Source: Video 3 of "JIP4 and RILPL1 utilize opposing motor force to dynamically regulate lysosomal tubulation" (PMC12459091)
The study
When lysosomal membranes are damaged, the kinase LRRK2 is recruited to lysosomes, which can then form thin tubules (a process the authors call LYTL). The authors study which proteins control these tubules, in cultured cells.

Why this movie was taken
To image the tubules together with the microtubule network in live cells. U2OS cells express 3xflag-LRRK2 (not visible), mNeonGreen-JIP4 (a motor adaptor protein that marks LRRK2-positive damaged lysosomes and their tubules) and TUBB5-HaloTag (tubulin, labelling microtubules). They were treated with LLOME, which damages lysosomes, for 2 h. Two panels show the same field: left, merge; right, one channel alone. The colours are not stated; from the layout, cyan appears to be JIP4 and red-orange tubulin. Filled and outlined white arrowheads were added by the authors to mark places of interest. Confocal imaging, stated as 4 min at one stack every 3 s; no clock is visible in the frames supplied. Scale bar 2 µm.

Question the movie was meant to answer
How are the JIP4-labelled tubules positioned relative to microtubules, and how does this change over time, if at all?

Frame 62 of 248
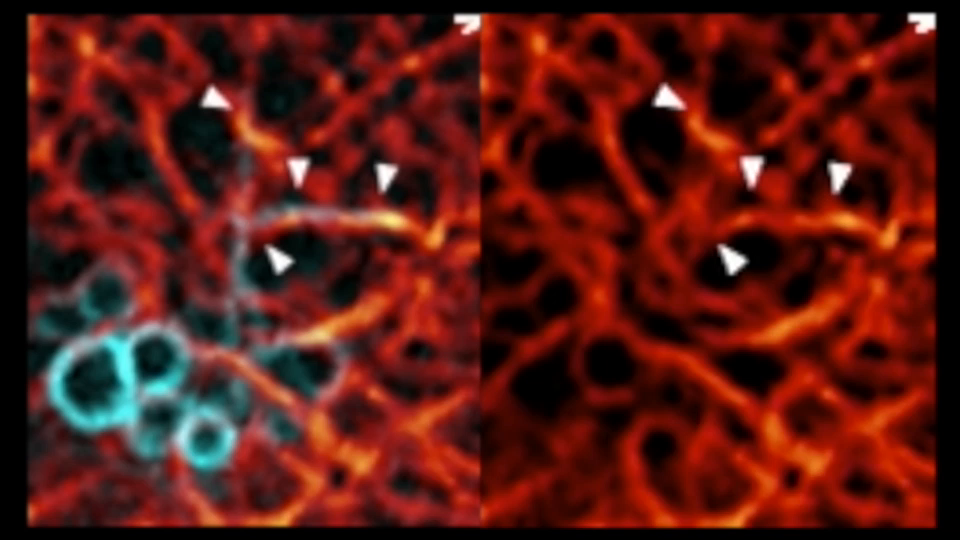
LLOME has damaged the lysosomal membranes of this U2OS cell, which is now two hours into its response. From other work, LRRK2 recruited to such lysosomes phosphorylates Rab GTPases, including Rab10, and these bring in JIP4. JIP4 can bind both kinesin-1 and dynein–dynactin, so it could couple the membrane to motors that pull out a tubule along a microtubule. The movie asks whether tubules really follow these tracks, and whether they stay on them.

The response is well established here: JIP4 coats a cluster of round, probably swollen lysosomes as rings, strongly on some and weakly on others. Near the cluster, a fainter, thin JIP4 tubule extends away and appears to branch, although its connection to a particular lysosome is unclear. The branch marked by arrowheads curves alongside a microtubule or small bundle, overlapping it distally but lying slightly to one side nearer the branch point. The other, straighter stretch has only weak tubulin signal beneath it, so it may lack a well-defined track there.

The tubule is therefore probably only partly aligned with microtubules. In a network this dense some overlap could be chance; if the two move together later, that would argue for attachment. Microtubule polarity, and so the motor involved, cannot be read here.

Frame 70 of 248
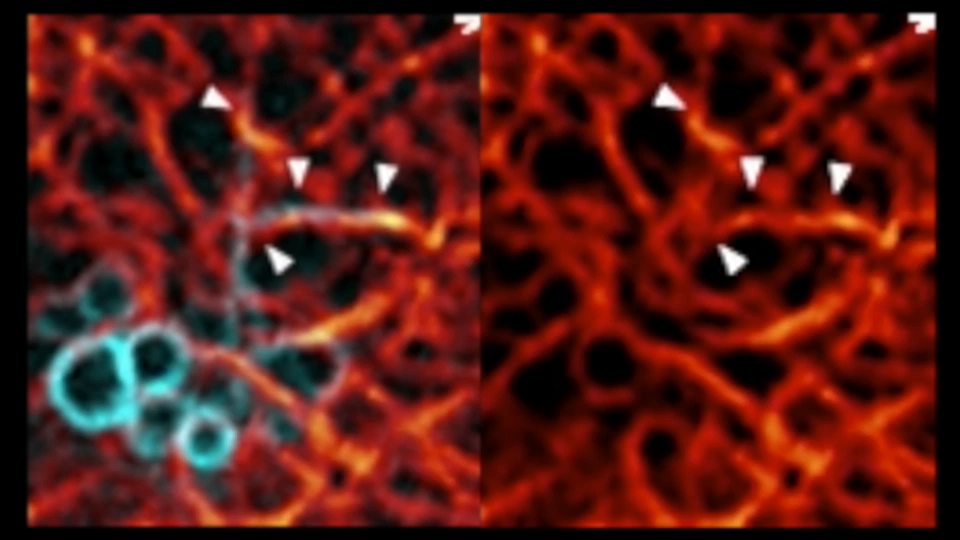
The tubule, the lysosomes and the microtubules show no change here, and this cannot be read as stability. Even the finest texture of the tubulin network is the same throughout, whereas living microtubules, with growing and shrinking ends and thermal bending, would differ at least slightly between stacks taken 3 s apart. The movie simply shows each recorded stack several times over, so no cell time has passed.

The evidence is therefore still a single snapshot: the JIP4 tubule overlaps a microtubule along the distal part of its curved branch, with looser alignment near the branch point. Whether motors linked through JIP4 hold the membrane on that track, or the two merely cross in a dense network, remains open. The useful test comes with the next stacks: an attached tubule should bend and shift with its microtubule, or slide along it, whereas an unattached one should drift away.

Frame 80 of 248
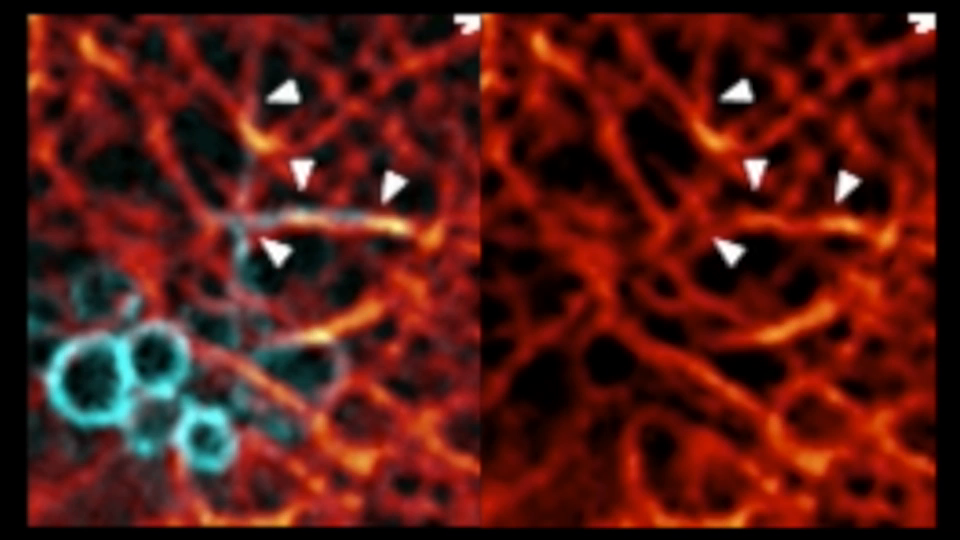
The JIP4-coated branch first bends with its microtubule, then partly parts from it. Two stacks, about 6 s of cell time, have passed. In the first step the middle of the branch and the tubulin line beneath it sag in the same direction by a similar small amount, which supports physical attachment over chance overlap, though shared cytoplasmic motion could carry both. In the second step the membrane springs back more than the track does, opening a gap of up to about a tubule's width midway while the distal overlap persists. The grip is therefore probably distal, with looser membrane behind it.

Meanwhile the tip creeps slightly farther out, and a short JIP4 arm appears on the opposite side of the branch point. The straighter stretch can be followed faintly farther from the lysosomes, beyond the bright microtubule it crosses. These parts may be extending, but membrane entering the focal plane would look similar. The lysosomes hardly move, so the remodelling is mainly in the tubule and network.

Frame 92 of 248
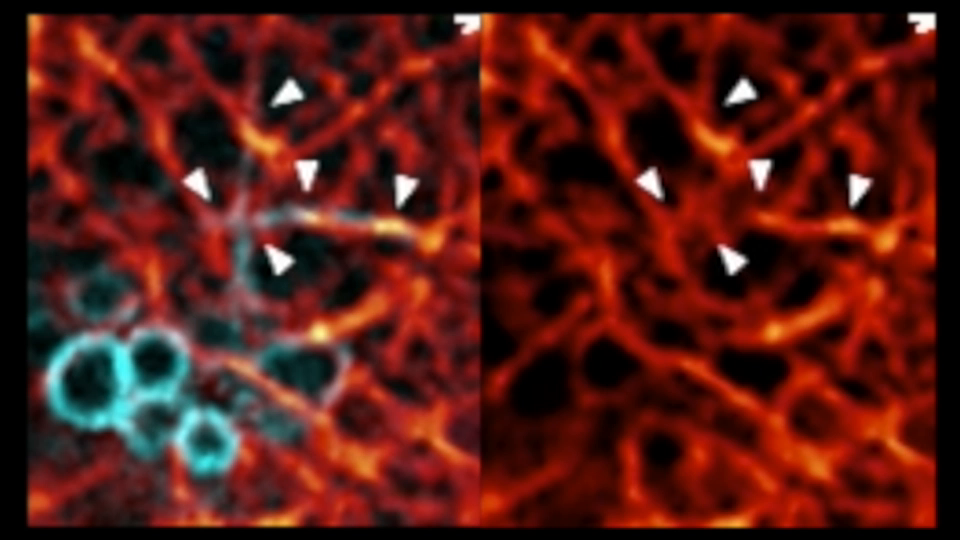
The JIP4 tubule stays extended even as microtubule support near its branch point weakens, so continuous contact with a track does not seem necessary to hold it over a few seconds. One recorded stack, about 3 s, separates these states. In that step the tubulin line under the side branch loses its end nearest the branch point, while JIP4 still spans the gap. That microtubule may have shortened, since depolymerisation is fast enough, but it could also have slipped out of focus.

Distally, membrane and microtubule still overlap and tilt together, strengthening the case for attachment there, and the tip advances a little farther. On the other side of the branch point, the short, faint JIP4 arm still points toward an oblique microtubule, and the authors now mark it. The tubule may thus be anchored at a few points, with unsupported membrane stretched between them. The lysosomes barely move, so they are not visibly being pulled toward the tubule.

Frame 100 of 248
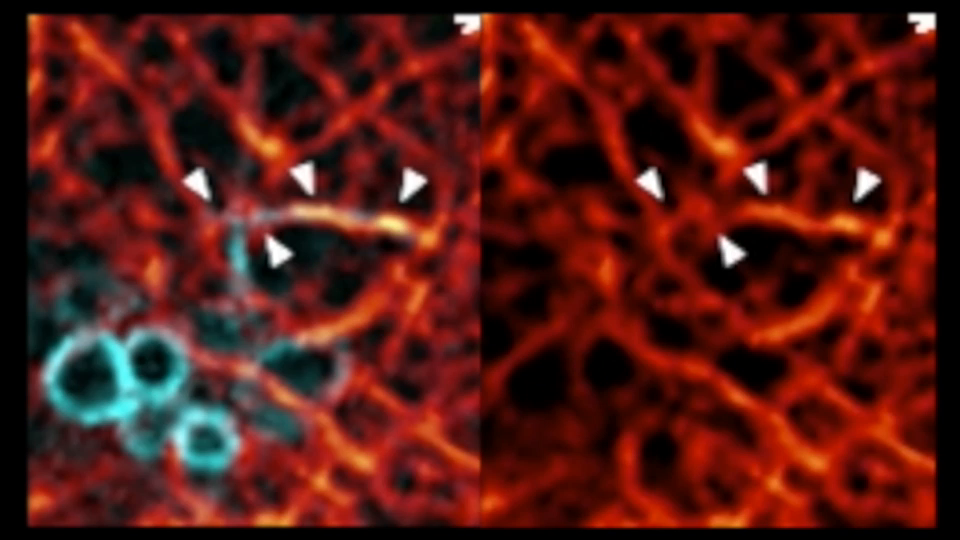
The damaged lysosomes' tubule dims along its far arm while the microtubule-aligned side branch stays bright, so its parts behave differently. JIP4 on the straight stretch beyond the branch point falls to roughly half, though a faint trace remains, while the stem below it brightens. Because the arm is still traceable, partial defocus or loss of coat is more likely than retraction or breakage; a weak lysosome ring beside the cluster fades in the same step, which favours focus.

Along the side branch, JIP4 and tubulin overlap over a longer stretch, and the tubulin line reaches back toward the branch point. The microtubule may have regrown or slid, but such quick recovery also makes a brief loss of focus more likely for the shortening suggested earlier. A short JIP4 bridge near the branch point still has little tubulin beneath it. This favours local attachment along the side branch, probably through JIP4-linked motors. The change comes in one step of about 3 s.

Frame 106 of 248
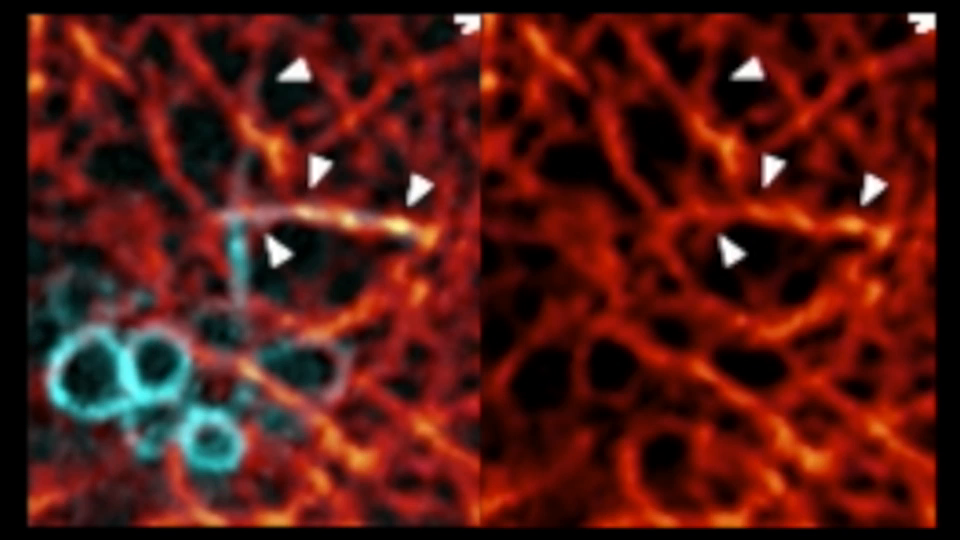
The lysosomal tubule's far arm brightens again, and the microtubule along the side branch now runs unbroken to the branch point, so most of this branch has a track beneath it. Faint JIP4 continues the line of the stem past the bright oblique microtubule to a new arrowhead, where tubulin is weak. Its recovery along the same path within about 3 s fits the arm tilting out of and back into the focal plane, or a coat that fluctuates, better than retraction and rapid regrowth.

Tubulin now fills the short gap that JIP4 had bridged alone. The microtubule may have grown or slid along the membrane, or come back into focus. If it grew, the membrane was there first and the track caught up. JIP4 and tubulin stay together distally, which fits continued attachment, while the stem has little clear tubulin along it.

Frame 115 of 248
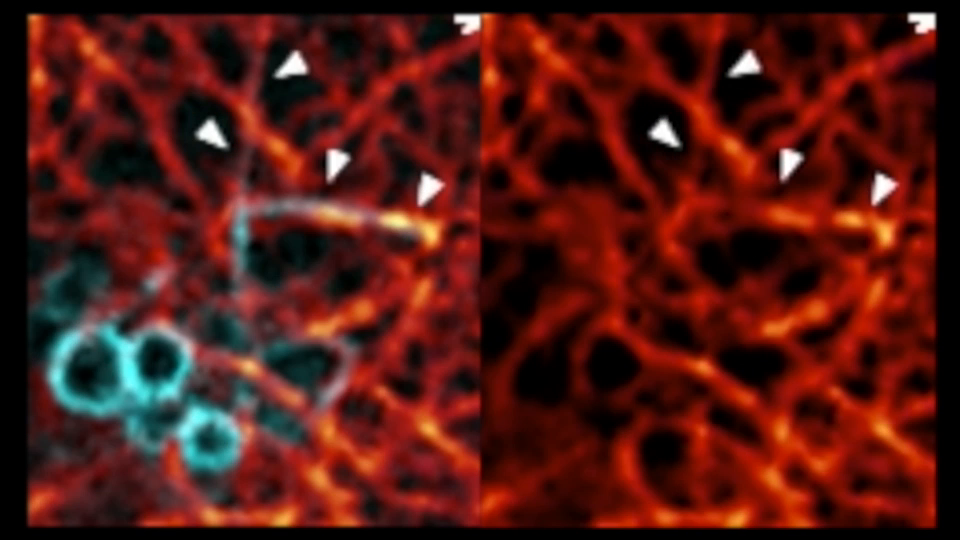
The damaged lysosome's tubule stays intact while its microtubule track becomes patchy, so this membrane does not need continuous contact along its length. Over two steps, about 6 s, tubulin fades from the branch point outward and a weaker gap opens farther along. JIP4 still runs across both, and its unsupported part now bows into a smooth arch. At the distal end JIP4 and tubulin still overlap, though the tip begins to lie to one side. The track I described as reaching the branch point was therefore short-lived. Depolymerisation or sliding could explain its loss, but so could a shift in focus.

The short arm opposite the side branch disappears in the second step, whereas the far arm persists and can be followed past the oblique microtubule. JIP4 first concentrates in a spot on the stem, then spreads out, perhaps as coat or membrane moves along the tubule. Beside the bright lysosomes a compact JIP4 spot also brightens and shifts outward, toward the stem, possibly the tip of another tubule.

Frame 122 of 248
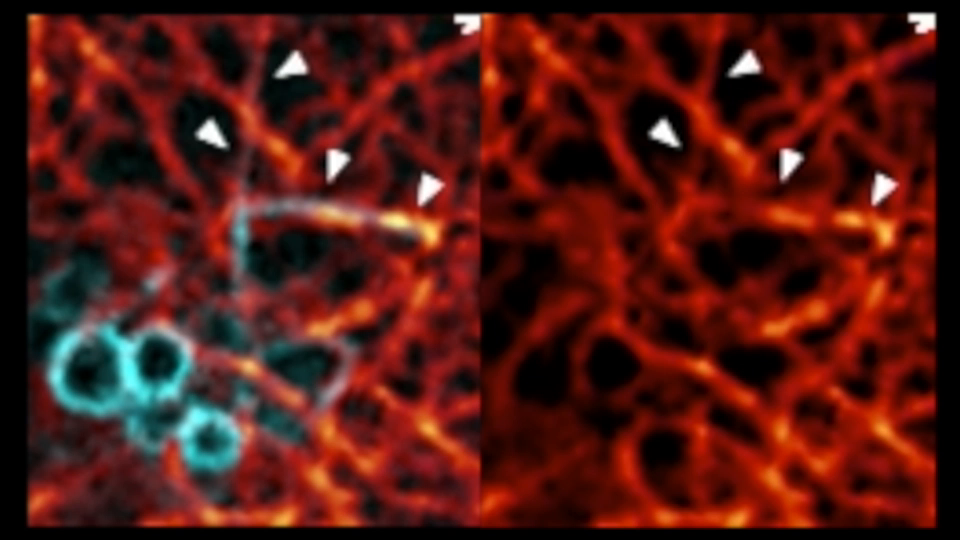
The tubule, lysosomes and microtubules show no change across this interval: even the fine tubulin texture stays the same, so the authors are probably holding one recorded stack again and little or no cell time has passed. The lasting arch and tubulin gap therefore say nothing about how long the membrane can stay off its track.

In this held state, the side branch shows two kinds of membrane. Near the branch point, JIP4 runs as a smooth arch over weak tubulin. Farther out it overlaps a bright but interrupted microtubule, and it fades near a bright spot where tubulin lines meet or cross. That outer stretch could be where JIP4-linked motors grip and keep the arch stretched, but tension cannot be read from shape alone. When recording resumes, a loss of distal overlap followed by recoil or slackening of the arch would support that idea.

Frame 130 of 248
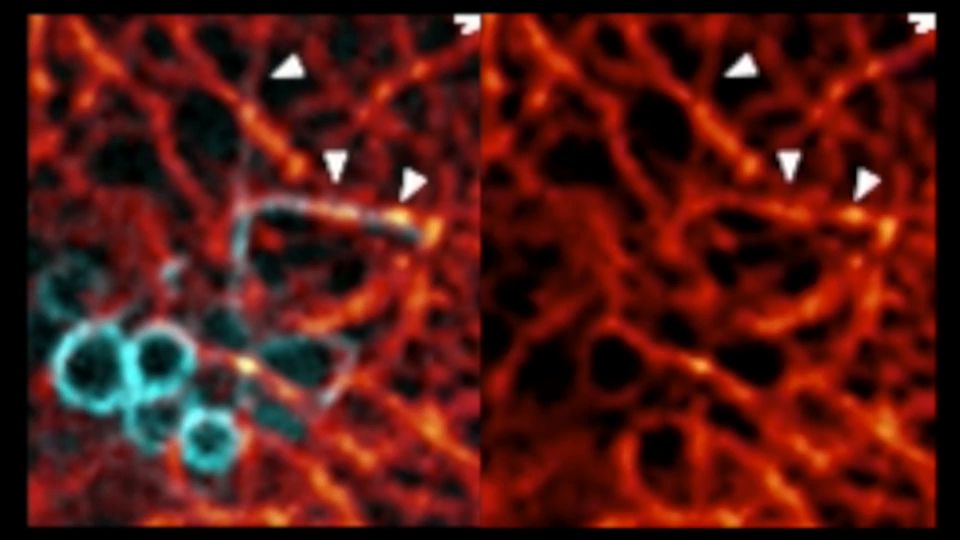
The tubule's contact with microtubules shifts along its length: support returns near the branch point while the distal fit loosens. In one step, probably about 3 s before the image is held again, a thin tubulin line fills most of the stretch JIP4 had spanned alone. It now follows the arch to the branch point, where it bends away from the JIP4 stem. A microtubule could regrow or slide this far in seconds, but repeated loss and return along the same path also fits movement through focus.

Distally, JIP4 now runs beside the brightest tubulin rather than directly over it, although its end still lies near the spot where tubulin lines meet. The branch does not recoil or slacken. This weakens my idea that the whole outer stretch grips the track and holds the arch taut; a few contacts, perhaps at the tip or branch point, could suffice. A small shift between channels could also create the offset. The far arm is fainter but still traceable, and the lysosomes barely move.

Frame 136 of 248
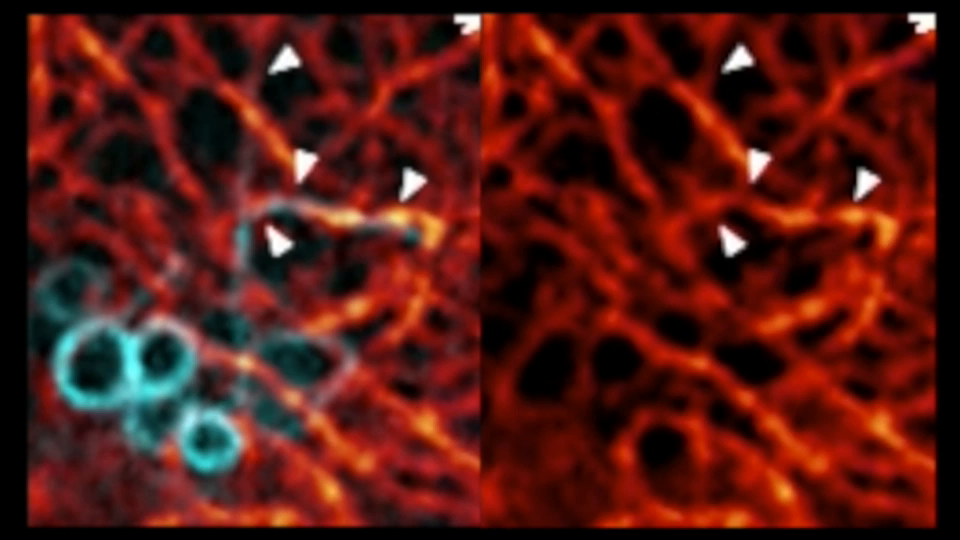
The JIP4 tubule and its microtubule change shape together midway while the tip strays farther from the track, so attachment looks local. In one step, about 3 s, the nearly straight branch becomes wavy: JIP4 dips in the middle, and the brightened tubulin track dips with it. A shared local bend is hard to explain by chance crossing, although cytoplasmic flow could push both. Beyond this contact the distal offset I noted last time widens slightly, to about a tubule's width, so the tip is diverging from the bright line and may be free or riding a track too faint to see.

Toward the branch point, JIP4 still rises over a small arch where tubulin is weaker and lies partly to its outer side. The microtubule may have bent or slid, carrying the membrane where JIP4-linked motors hold it and leaving the rest free. Beside the bright lysosomes, the small JIP4 spot now trails a thin tail back to the cluster, so it is probably the leading end of a second tubule. The large lysosomes barely move.

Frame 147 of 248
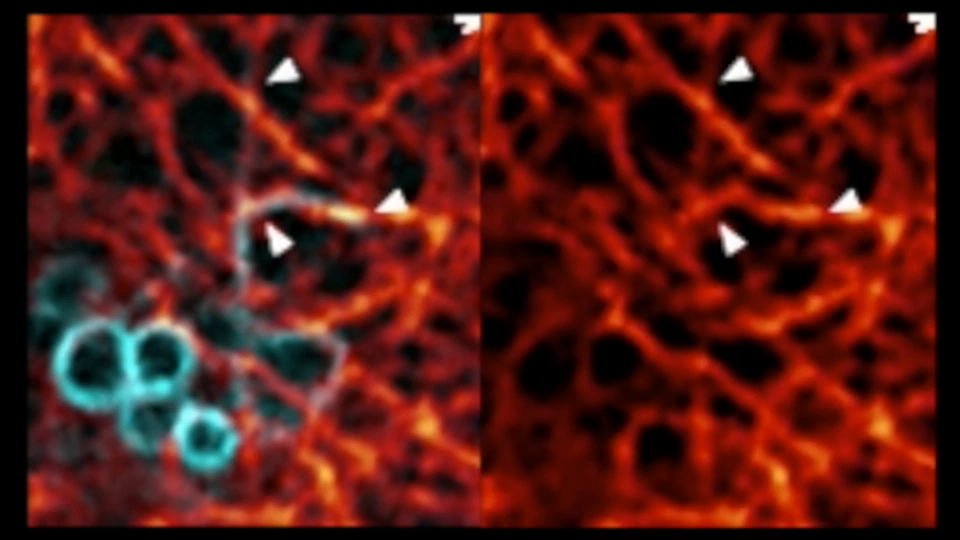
The JIP4 tubule abruptly shortens beside a microtubule that stays in place, so the membrane can withdraw without the nearby track disappearing. First, in one step, tubulin fills in along the arch and the tip makes its farthest reach yet, curving away from the bright tubulin line. In the next step, about 3 s, the side branch loses about a third of its length, while tubulin continues past the new tip to the bright spot where lines meet.

The lost stretch was the part that had diverged from its track. It may have lost its motor contacts and recoiled under membrane tension, or been drawn back by JIP4-linked motors. Scission is possible, though no fragment is visible; the persisting tubulin makes a focus shift less likely. The new tip overlaps its microtubule, whereas the arch behind it lies slightly to one side, so a contact near the end probably stopped further collapse. Near the bright lysosomes the second JIP4 strand is beaded but present. The far arm stays faint, and the large lysosomes barely move.

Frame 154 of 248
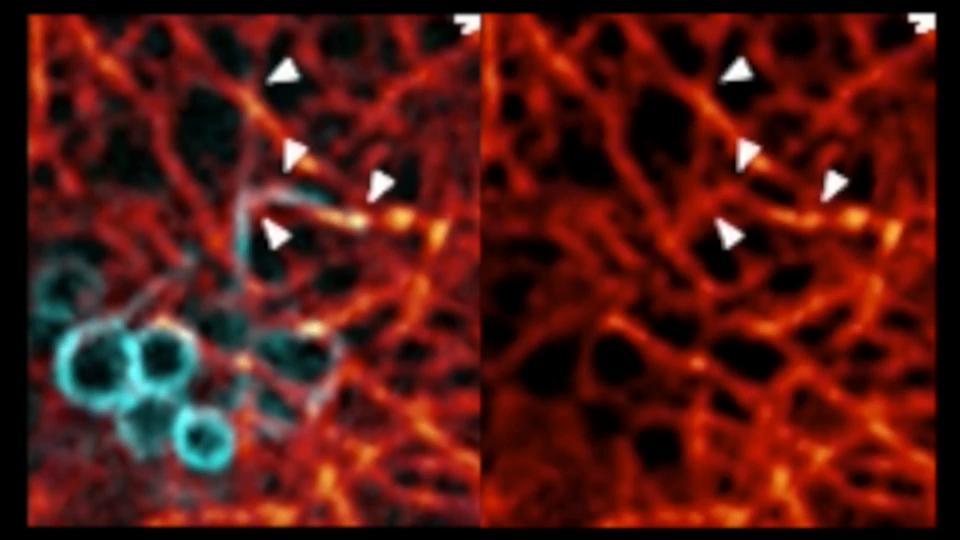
The JIP4 tubule's arch parts further from its microtubule: the middle of the side branch lifts to one side, now by nearly a tubule's width, while its outer end still overlaps the track. One step, about 3 s, brings this shift. Tubulin weakens beneath the middle and brightens distally, leaving the JIP4 arch, newly marked by the authors, with little tubulin directly beneath it. The membrane probably lost contacts along this stretch but kept one near its tip, where JIP4-linked motors may hold it and stop further withdrawal. Because the offset is confined to the middle, a uniform shift between channels explains it poorly.

Beside the bright lysosomes, the second JIP4 strand becomes a continuous, straight line and reaches a little farther, with no strong tubulin along it. Its end has been moving outward for several stacks, first as a spot and then with a tail, so it is probably a genuine second tubule growing from the cluster. A neighbouring weak lysosome sharpens into a ring in the same step, so focus may account for some of the added clarity.

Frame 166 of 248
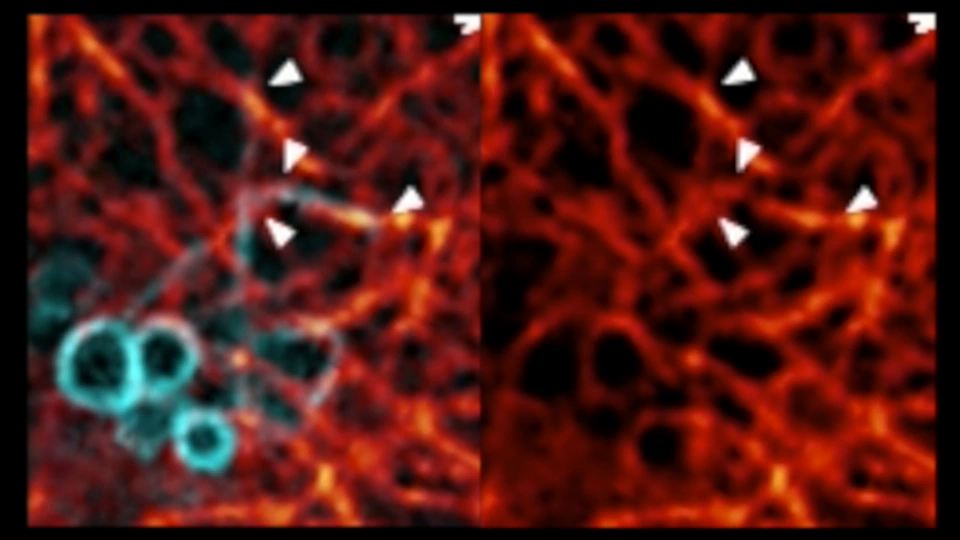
The JIP4 tubule begins to re-extend along the microtubule from which it had withdrawn. One step, about 3 s, carries the tip of the side branch a short way outward, recovering only about a sixth of what was lost, and the authors move their arrowhead with it. Most of the outer branch overlaps the bright tubulin, although the very tip hooks slightly aside. Loss and regain of membrane on a persistent track suggests reversible extension, probably a balance between JIP4-linked motor pulling and membrane tension. A tilt of the tip through focus could still mimic so small a gain.

Meanwhile tubulin thins toward the branch point, leaving a clear gap that the JIP4 arch still spans. The membrane thus keeps track overlap distally while lacking visible support behind, which fits pulling from a distal contact.

The second strand lengthens by a larger amount and now reaches from near the bright lysosomes almost to the stem. It persists while the neighbouring weak ring blurs, so it is probably a real growing tubule, though no junction with the stem is resolved.

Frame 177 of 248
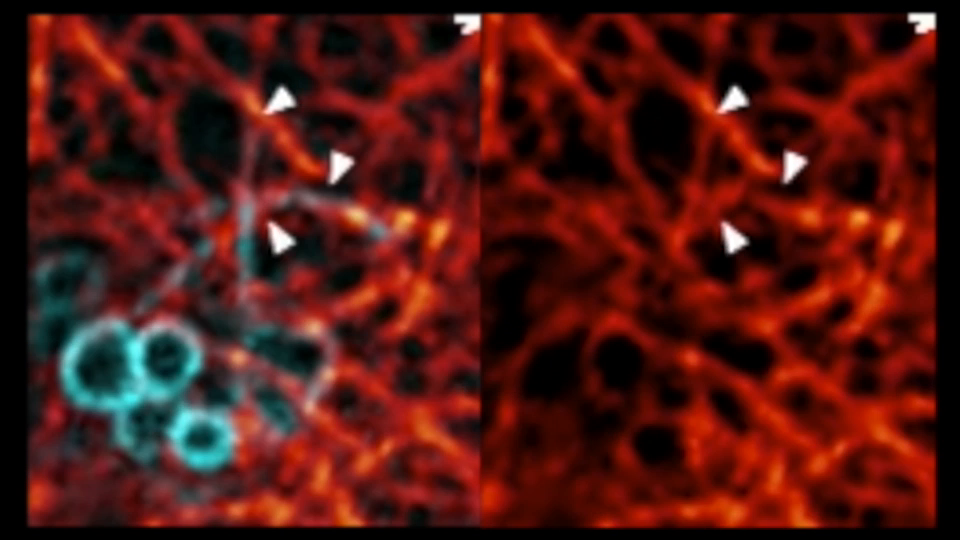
The JIP4 tubule's side branch keeps growing outward while its tip leaves the bright microtubule, so a visible track beneath the very end is not needed to extend it. There are two steps of about 3 s each. In the first, the tip moves out a little and hooks to one side of the tubulin line; in the second, it grows farther and passes beside the bright tubulin spot, while membrane just behind still meets a bright tubulin segment. JIP4-linked motors may hold it at that segment, or the tip may have moved onto a crossing microtubule too faint to see. The tip reached out along much the same diverging path before its earlier withdrawal, which makes a faint track plausible.

Toward the branch point, JIP4 still arches over weak tubulin. A short new JIP4 arm reappears opposite the side branch and lengthens in the second step. The far arm becomes clearer up to the oblique microtubule. The second strand keeps its reach but turns beaded, which could mean uneven JIP4 coating, local swelling or defocus.

